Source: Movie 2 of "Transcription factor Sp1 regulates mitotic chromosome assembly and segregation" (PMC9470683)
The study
The authors use an auxin-inducible degron to remove Sp1 rapidly from human RPE-1 cells shortly before division, and test whether Sp1 has a role in mitosis itself, separate from its role in interphase transcription.

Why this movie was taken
It is one of a pair of live recordings, control (water) and auxin. By file order this should be the auxin movie (500 µM, added 2 h before imaging began), but the file itself carries no treatment label, so this is not certain. The cells are mAID-Sp1 RPE-1 expressing H2B-mCherry, which marks chromatin; it is shown in greyscale in a single small panel. Imaging was at 20x on a widefield microscope at 37 °C, one frame every 3 min. The printed clock is h:min and runs from -00:09 to 02:42; the movie starts 9 min before entry into mitosis. No scale bar is visible in the frames supplied.

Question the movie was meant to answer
How do the chromosomes of a cell treated to degrade Sp1 behave during mitosis, and how long does each stage take?

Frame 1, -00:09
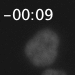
This RPE-1 cell is still in late G2, its duplicated genome decondensed inside an intact nucleus: H2B-mCherry, built into nucleosomes, fills a smooth-edged, slightly indented oval at low, nearly even intensity, with no threads that would mark condensed chromosomes. A fainter patch within it is probably a nucleolus, where chromatin is sparse, so nucleolar disassembly has probably not finished. A second interphase nucleus lies beside it.

Normally, rising cyclin B–Cdk1 activity drives condensin to compact the chromatids and then breaks down the nuclear envelope. Spindle microtubules capture kinetochores, Aurora B destabilises faulty attachments, and the checkpoint restrains APC/C until every kinetochore is attached. Separase then cleaves cohesin and the sisters part. H2B reports only the chromatin in this sequence; spindle, kinetochores and envelope must be inferred.

Sp1 is known mainly as an activator at GC-rich promoters. With the mAID tag, auxin should let TIR1-SCF ubiquitinate it for proteasomal destruction within hours, too late to disturb most of the preceding cell cycle, though short-lived transcripts could still fall. If this is the auxin cell, the test is whether chromosomes align and segregate accurately and on time. Neither Sp1 loss nor treatment is visible here, and the nucleus looks ordinary.

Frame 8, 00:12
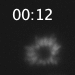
The cell has entered mitosis and reached prometaphase, its chromosomes arranged around what is probably the nascent spindle. A notch deepens in one side of the nucleus by -00:06, probably where centrosomal microtubules and envelope-bound dynein pull on the envelope. Between -00:03 and 00:03 the smooth outline gives way to a lumpy ring, so the nuclear envelope most likely broke down in this window. The chromatin-free centre opens near the notch, which fits microtubules invading from that side.

By 00:12 the ring has tightened and brightened as condensation and crowding concentrate H2B, and chromosome arms splay outward like spokes. In RPE-1 cells such rings are known to form early, with centromeres facing the spindle while chromokinesins such as Kid push arms away.

We are probably looking roughly along the spindle axis, so alignment cannot be judged; a monopolar spindle could also make this rosette. The timing so far looks ordinary, with no visible defect attributable to Sp1 loss.

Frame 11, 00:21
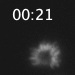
The cell is still in prometaphase or an unresolved metaphase: its chromosomes stay arranged around a central clearing, and no sister chromatids have visibly separated. Between 00:12 and 00:21 the ring contracts modestly, by about a tenth in area, and its H2B signal brightens, suggesting tighter packing as microtubules gather kinetochores and condensin continues to shorten the arms, which still radiate outward.

The ring also becomes uneven. By 00:21 one side has faded, leaving a horseshoe, while the centre looks slightly hazier. Chromosomes may have shifted from that side, but the ring has more likely tilted, carrying that arc out of focus.

In RPE-1 cells the bipolar spindle usually lies parallel to the substrate, showing the plate as an edge-on bar. The paper's water-treated cell did this quickly: its similar early ring folded into a compact bar by about 00:15–00:18. The ring persisting here therefore suggests slower alignment, a spindle that is still tilted or upright, or one that is monopolar. Anaphase itself is not yet late, and nothing here ties the difference to Sp1 loss.

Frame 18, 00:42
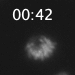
The cell is still before anaphase, and its chromosomes are being rearranged without settling into a stable plate. Between 00:24 and 00:33 the ring keeps its overall size, but individual arms jut outward and chromatin partly fills its centre. At 00:36 the chromosomes briefly look like uneven columns, but by 00:42 they form one compact horseshoe, so that was not sister separation.

The horseshoe's faint side now lies opposite where it was at 00:21. The spindle and its chromosomes have probably tilted or rotated, perhaps through cortical dynein pulling on astral microtubules, although chromosomes moving within the ring could contribute.

About 40 min after envelope breakdown, the absence of anaphase is not yet a delay for these recordings: the paper's water-treated cell also had no separated sisters until 00:51. What differs is alignment, since that cell had held a compact, edge-on plate since about 00:18. Unattached kinetochores probably keep the checkpoint active here. A monopolar or poorly oriented spindle, or faulty attachments, could explain the missing plate. Sp1 loss is a possible cause, but phototoxicity or viewing angle in a single cell could contribute.

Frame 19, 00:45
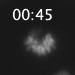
The cell remains in mitosis with its chromosomes in one curved mass, and no second set has parted from it, so there is still no sign of anaphase. Over these 3 min the horseshoe opens into a wide V, while faint, blurred H2B signal persists across the gap. Some chromosomes therefore probably still close the ring out of focus, and the whole array is tilting further, perhaps as cortical dynein pulls on astral microtubules. Chromosomes sliding along the ring could produce the same change.

Arms now run side by side as near-parallel streaks, especially on one limb, and many point away from the hollow. That fits kinetochores held toward a pole near the hollow while chromokinesins push arms outward, as in monopolar spindles. A tilted bipolar ring remains possible, since neither poles nor kinetochores are labelled.

The checkpoint is probably still active while no plate is visible; any link to Sp1 loss remains untested in this one cell.

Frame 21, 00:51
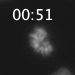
The cell is still in mitosis before any visible anaphase, and its whole chromosome array is turning and closing up. Both limbs of the V swing in the same sense, one rising as the other drops, so the hollow that faced one side at 00:45 is only a narrow cleft facing a neighbouring side by 00:51. This shared motion favours rotation of the whole spindle, probably by dynein pulling astral microtubules at the cortex, over chromosomes sliding individually.

At 00:48 a thin gap appears at the V's vertex, but by 00:51 chromatin is continuous there, so sisters had not parted. Most of the hollow closes between 00:48 and 00:51, as faint chromatin across the gap gives way to a bright lobe. Chromosomes may be congressing toward a plate, or a tilted ring may be turning edge-on; the mass is still too broad and ragged to call a metaphase plate.

At 00:51 the paper's water-treated cell had already parted its sisters from a compact plate. From here this cell is late as well as poorly aligned, which fits continued checkpoint signalling, though one control cell sets only a rough baseline and the cause remains unresolved.

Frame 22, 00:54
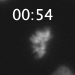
The cell is still held before anaphase, and its chromosome array keeps turning without flattening into a plate. Over these 3 min the upper end of the mass swings to one side and the lower end to the other, so its long axis shifts markedly. Continued rotation of the spindle, probably by cortical dynein pulling on astral microtubules, would explain this.

Rotation is not the whole story, because a lateral lobe stays almost in place while the lower end narrows. The upper chromosomes, hazy at 00:51, are now brighter and sharper, so the array has probably also tilted, bringing them into focus; some chromosomes may have moved individually too.

The cleft has closed to a shallow indentation and a small internal gap, but clumps of arms still project in several directions. A flat plate simply turning edge-on should have become a cleaner bar, so chromosomes are probably still incompletely aligned, with the checkpoint likely still active. The H2B masses remain joined, so no sister separation is visible.

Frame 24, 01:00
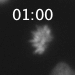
The cell is still held in mitosis, and its chromosomes change from separate clumps into a more continuous array of nearly the same size. The indentation and internal gap of 00:54 fill in by 01:00, with fine arms fringing the edge, most clearly on one side. The array's area grows by only about 4% and its H2B signal falls by a similarly small amount, so a tilt toward face-on can be no more than beginning, and nothing suggests that chromosomes have decondensed. Chromosomes shifting within the array or into focus probably account for the filling.

The sustained turning has paused: the long axis tips by about 15° at 00:57 and swings back by 01:00, as if opposing cortical pulls on astral microtubules were nearly balanced.

Unlike the early ring, the array now has a filled middle. Chromosomes may have moved inward over a bipolar spindle to form a disc seen obliquely, but a collapsed or monopolar array could look similar. No sisters have visibly parted about an hour after envelope breakdown, so prolonged checkpoint signalling remains the likeliest reason for the delay.

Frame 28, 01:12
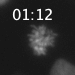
The cell is still held before anaphase, and its chromosome array is opening into a broad, irregular rosette. Between 01:00 and 01:12 the array widens by about a quarter, mostly after 01:06, while its length barely changes and its H2B signal dims without being lost overall. This is what a disc tilting toward face-on about its long axis would show, supporting continued spindle tilting, probably by cortical dynein.

More individual arms now radiate around most of the rim, as expected if chromokinesins push them outward from the spindle. An off-centre hollow appears by 01:03 and persists, so the middle is less completely filled than 01:00 suggested. The hollow alone says little about alignment, because metaphase chromosomes seen along the spindle axis can also form a ring; the deep indentation in the rim by 01:12 is better evidence that some chromosomes are out of place. A monopolar array remains possible.

Cohesion fatigue can scatter sisters during prolonged arrest, but it seems early for it: in RPE-1 cells arrested by CENP-E inhibition, those that scattered did so about 6 h after envelope breakdown (PMC3149067). At roughly 70 min the delay is substantial, probably checkpoint-maintained, with its cause still open.

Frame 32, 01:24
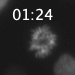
The chromosomes have gathered from an irregular rosette into a rounder ring, suggesting that stragglers joined a common arrangement around the spindle. A hollow opens near the middle by 01:15, blurs at 01:21 and is clear at 01:24. A bright clump bulging from one edge at 01:15–01:18 merges into the rim by 01:21, though a notch remains beside it. Chromosome movement along spindle microtubules probably contributed, but tilt and focus could account for part of it.

The array stays face-on, with arms radiating outward, so the earlier large swings have subsided. A rounder ring is compatible with a metaphase plate viewed down the spindle axis, so alignment may have improved. A monopolar array remains possible.

No sisters have visibly separated after over 80 min, so the checkpoint is probably still active; in this orientation, however, early anaphase could be hidden because sister sets would overlap.

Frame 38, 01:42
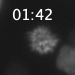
The cell is still arrested before anaphase, and the tidy ring of chromosomes has not lasted. By 01:27 the earlier notch closes, and the arms radiate from the hollow ring like spokes. Between 01:27 and 01:33 a clump, probably one or a few chromosomes, bulges from the rim, about 60° round from the part nearest the neighbouring nucleus. It appears as splayed arms at 01:36 and is largely drawn back in by 01:42. Such an excursion suggests that some kinetochore attachments are unstable, perhaps being released by Aurora B and recaptured, although local tilt could exaggerate it. Its return fits recapture of a paired chromosome better than cohesion fatigue, which in other RPE-1 arrests took several hours to scatter chromosomes (PMC3149067), but single chromatids remain unresolved.

From 01:36 the hollow fills, leaving a disc with one brighter half, as if the array were tilting again or chromosomes were moving over the spindle centre.

Anaphase hidden by overlap at 01:24 now looks unlikely: it normally takes minutes, yet 18 min later no separate masses have emerged and the arms remain condensed. At about 100 min, the checkpoint probably still holds.

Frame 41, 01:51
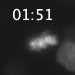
The chromosomes now form a metaphase-like plate seen nearly edge-on, so the spindle has probably swung its axis down toward the substrate. By 01:45 one side of the disc blurs as it leaves focus. The disc foreshortens by 01:48, then becomes a compact bar by 01:51, mostly in the last 3 min. The bar remains nearly as long as the disc was wide, while its H2B signal brightens as more chromatin overlaps along the line of sight. Tilting explains this better than a general collapse of the chromosomes, and cortical dynein pulling on astral microtubules probably drives it.

A compact bar strongly favours a bipolar spindle and makes the monopolar array I kept open much less likely. The mass seen at 00:54 was more ragged, so alignment has probably improved since.

A faint tuft still projects from one face, perhaps a misaligned chromosome or a protruding arm. No sisters have separated, so the checkpoint may still be active at about 110 min.

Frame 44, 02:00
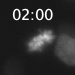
The cell holds its metaphase-like plate for another 9 min without entering anaphase, and the plate's edges remain unsettled. The tuft on one face at 01:51 is gone by 01:54. A different one grows from the opposite face by 01:57 and is reduced to a short bump by 02:00, when a thin strand juts from the first face. Seen edge-on, these faces look toward the poles, so a few chromosomes or long arms are probably moving poleward and back, though plate tilt could also bring arms in and out of view. Such tufts are not abnormal in themselves: the paper's water-treated cell shows similar ones on its plate shortly before a clean anaphase. They become evidence for unstable attachments only alongside the long delay.

The bar's long axis turns one way by about 15°, so the spindle is still rotating, but slowly and within the range that the control plate also shows. It stays edge-on, though less even, with an indentation near one end. No continuous gap divides it into sister sets. About two hours after envelope breakdown, checkpoint arrest remains likely; Sp1's contribution is unresolved.

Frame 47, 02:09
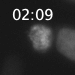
The cell loses its bar-like plate and still shows no clear anaphase: its chromosomes now form a broad, filled disc. The array turns by about 70° in the same sense as before, until its long axis runs roughly alongside the neighbouring nucleus; it widens by nearly half and shortens only slightly while its H2B signal dims. The spindle has therefore rotated and probably tilted back toward face-on, again perhaps through cortical dynein. A plate thickening as sister sets begin to part could also widen it, but no trough divides the mass.

The plate does not open as a rigid sheet. One end splays at 02:03 into a V of arms and is three-lobed by 02:06, while the other stays narrow and bright until 02:09. The plate may be twisted, or chromosomes may be leaving alignment through unstable attachments or an extra spindle pole. Cohesion fatigue is a weaker explanation, since RPE-1 chromosomes scattered only after several hours in other arrests (PMC3149067).

By 02:09 the lobes have merged, so they were not sister sets parting, and the outline is smoother. Early decondensation through mitotic slippage is possible, but the chromatin remains granular and one tuft projects; continued checkpoint arrest or the start of anaphase seems likelier.

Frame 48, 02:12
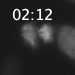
The cell has entered anaphase: its chromosomes have split into two masses with a cleft between them, moving apart toward and away from the neighbouring nucleus. APC/C has therefore probably become active, destroying securin and cyclin B so that separase cuts cohesin and microtubules pull the sisters apart. Such abrupt parting about 130 min after envelope breakdown, against about 50 min in the paper's water-treated cell, fits the checkpoint finally being satisfied, though some kinetochores could still be misattached. A two-way split indicates a functionally bipolar spindle, and argues against the slippage without division I raised at 02:09; the broad disc then may have been early anaphase with sister sets overlapping, not just tilt.

The two sets carry nearly equal total H2B signal, within a few per cent. The farther set looks dimmer because it is more spread, so there is no gross inequality in chromosome content, although the gain or loss of one or two chromosomes would not be detected. Segregation does not look entirely clean: a faint strand crosses the cleft from the nearer set, perhaps a lagging arm or a chromatin bridge, and the farther set trails a long tail at one end. Sp1 loss remains only a possible cause of the delay.

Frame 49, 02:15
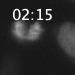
The two chromosome sets stay apart but do not move farther apart, and chromatin now links them. Both shift together away from the neighbouring nucleus, while the spacing between their centres stays about half a plate length. The whole spindle has probably moved, perhaps by cortical dynein pulling or a change in cell shape. In the paper's water-treated cell the sets began at much the same spacing and moved nearly twice as far apart within 3 min. Here, linked chromatids or weak spindle elongation may be limiting separation, though a spindle axis tilting out of the focal plane would also shorten the apparent distance.

A hazy H2B bridge joins the sets at one end, making a U, roughly where the farther set's tail lay at 02:12. Entangled sister DNA, merotelically attached lagging chromatids or overlapping out-of-focus arms could produce it. The farther set has brightened and become more compact, so its earlier dimness was probably tilt or focus.

Two sets remaining distinct after a nearly equal split still favour true anaphase, with its poleward separation stalled or hidden from view.

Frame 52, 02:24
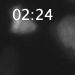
The cell is probably leaving mitosis, with its two chromosome sets beginning to decondense. The sets stay distinct through 02:21, and the hazy bridge of 02:15 has gone, leaving a narrow cleft, so that bridge was either resolved or mostly overlapping arms. Two persistent groups support true anaphase at 02:12, although minor segregation errors remain possible.

Between 02:21 and 02:24 the nearer set loses its lumpy texture and becomes a dimmer, smoother mass partly overlapping the brighter farther set. Falling Cdk1 activity and returning phosphatase activity normally let chromatin relax and envelopes reassemble about now, but defocus could also smooth the signal. The 12 min from separation matches the roughly 12–15 min taken by the paper's water-treated cell, so mitotic exit itself is not obviously slowed.

The sets never visibly draw apart: their centres stay about half a plate length apart through 02:21, whereas the control's sets reach a full plate length within about 6 min. The spindle axis may be tilted, stacking the daughters, or elongation may be weak; failed cytokinesis cannot be judged without a membrane marker. The clock also hides part of the farther set.

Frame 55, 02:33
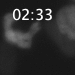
The cell is completing mitotic exit, but its chromatin forms a misshapen, lobed mass instead of two visibly separate, compact daughter nuclei. By 02:27 the side toward the neighbouring nucleus tapers to a small knob, which by 02:30 is a larger lobe on a narrow neck. By 02:33 the mass has opened into a broad, smooth U, its H2B signal dimmer and its limbs close to the interphase neighbour's brightness. This supports decondensation, probably with nuclear envelope reassembling around the chromatin while the cell reflattens and spreads it out.

The neck could be a chromatin bridge, or a lagging group of chromosomes being enclosed as a lobe. The small dark slit near the U's lower end is probably a gap between lobes.

The two sets at 02:24 can no longer be told apart, so overlapping or touching daughter nuclei cannot be distinguished from one polylobed nucleus in this frame alone. Two distinct sets of nearly equal H2B content beforehand make daughters of a true anaphase likelier than slippage, but they lie unusually close, and the sets may have come back together. Cytokinesis cannot be judged, and Sp1 loss is still only a candidate cause.

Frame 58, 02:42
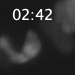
The chromatin is resolving into two misshapen bodies that touch, probably daughter nuclei re-forming side by side. By 02:36 a shallow notch and faint seam divide the base of the U. The seam then persists and deepens as the two sides take different shapes: a long crescent and, nearer the interphase neighbour, a rounded body that becomes a teardrop by 02:42. The narrow limb joins that teardrop as it broadens, so it was more likely part of one nucleus than a bridge between daughters. Each body holds roughly half of the H2B signal, as two daughters of the 02:12 split should, though a deep fold could mimic the seam. Reassembling envelope and reattachment of the cell probably shape these nuclei as they shift together.

Their centres lie little more than half a plate length apart, whereas the daughters of the paper's water-treated cell ended more than a full plate length apart. Weak spindle elongation, linked chromatin or failed cytokinesis could explain this. Odd shape alone says little, since one control daughter is also strongly indented, but neither control nucleus has such long limbs.

The clearest abnormality is the roughly 130 min before separation, against about 50 min in the control, consistent with a mitotic effect of Sp1 loss but not proven by one cell of each kind.

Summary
At mitotic entry, Cdk1 normally drives chromatin condensation and envelope breakdown. Microtubules then capture kinetochores, and the checkpoint blocks APC/C until all are attached. Here H2B-mCherry reports only the chromatin. The nucleus was smooth at -00:09 and became a lumpy ring by 00:03, so its envelope probably broke down around time zero. Chromosomes formed a tight rosette by 00:12, then stayed condensed and unseparated for about two hours. The array turned and tilted repeatedly (00:42–01:00), opened into a ring at 01:24, formed a bar-like plate at 01:51–02:00, and lost it by 02:09. At 02:12 it parted into two masses with nearly equal H2B content, probably a true anaphase as APC/C activated separase. They separated little afterwards. Chromatin smoothed by 02:24 and formed a lobed U by 02:33. By 02:42 it was two touching, misshapen bodies, probably daughter nuclei. Checkpoint activity, spindle forces and Sp1 loss were never directly visible.

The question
The movie answers partly, helped by the paper's water-treated cell. Condensation and ring formation looked alike in both (-00:09 to 00:09). The control then folded its ring into an edge-on plate by 00:15–00:18 and separated its sisters at 00:51; this cell showed its first compact bar at 01:51 and separated at 02:12, about 130 min after envelope breakdown. It was late from about 00:51 onward, but its alignment already differed by about 00:18: 00:51 shows a ragged mass, 01:24 a ring, 01:51–02:00 a plate. Metaphase onset cannot be timed exactly, because tilt obscures alignment. Separation to visible decondensation took about 12 min, much as in the control, so the delay lies before anaphase. There was no gross inequality between the sets; small segregation errors and cytokinesis are unresolved. One cell of each kind, with treatment known only from file order and caption, cannot show that Sp1 loss caused the delay.

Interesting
The chromosome array swung and tilted repeatedly (00:45–01:00, 01:45–02:09), well beyond the small turns of the control plate. Spindle anchoring may be unbalanced, or long arrest may simply allow more turning. I am fairly sure it reoriented, unsure why. Tracking centrosomes in 3D, with partial dynein or LGN depletion and duration-matched arrested controls, would test this.

The plate formed, showed changing tufts and then broadened (01:51–02:09). The control plate also carried tufts, so these alone are weak evidence of faulty attachment. Unstable attachments, tilt or the start of anaphase could explain the broadening; cohesion fatigue seems early, since RPE-1 cells that scattered in another arrest did so about 6 h after envelope breakdown (PMC3149067). Confidence is moderate to low. Labelled centromeres and Mad2, imaged in 3D, would separate these, and an Mps1 inhibitor would show whether the delay needs the checkpoint.

After parting, the two masses stayed about half a plate length apart through 02:21, while the control's reached a full plate length in about 6 min, and produced elongated, touching nuclei (02:15–02:42). A tilted axis, weak spindle elongation, linked chromatids or failed cytokinesis are possible, as is squeezing by neighbours. The shapes are clear, the cause is not. Membrane and tubulin markers, centromere counts and longer imaging would help. Longer imaging would also show whether the daughters arrest in G1, as cells are reported to do after mitoses longer than about 90 min (PMC10702821).

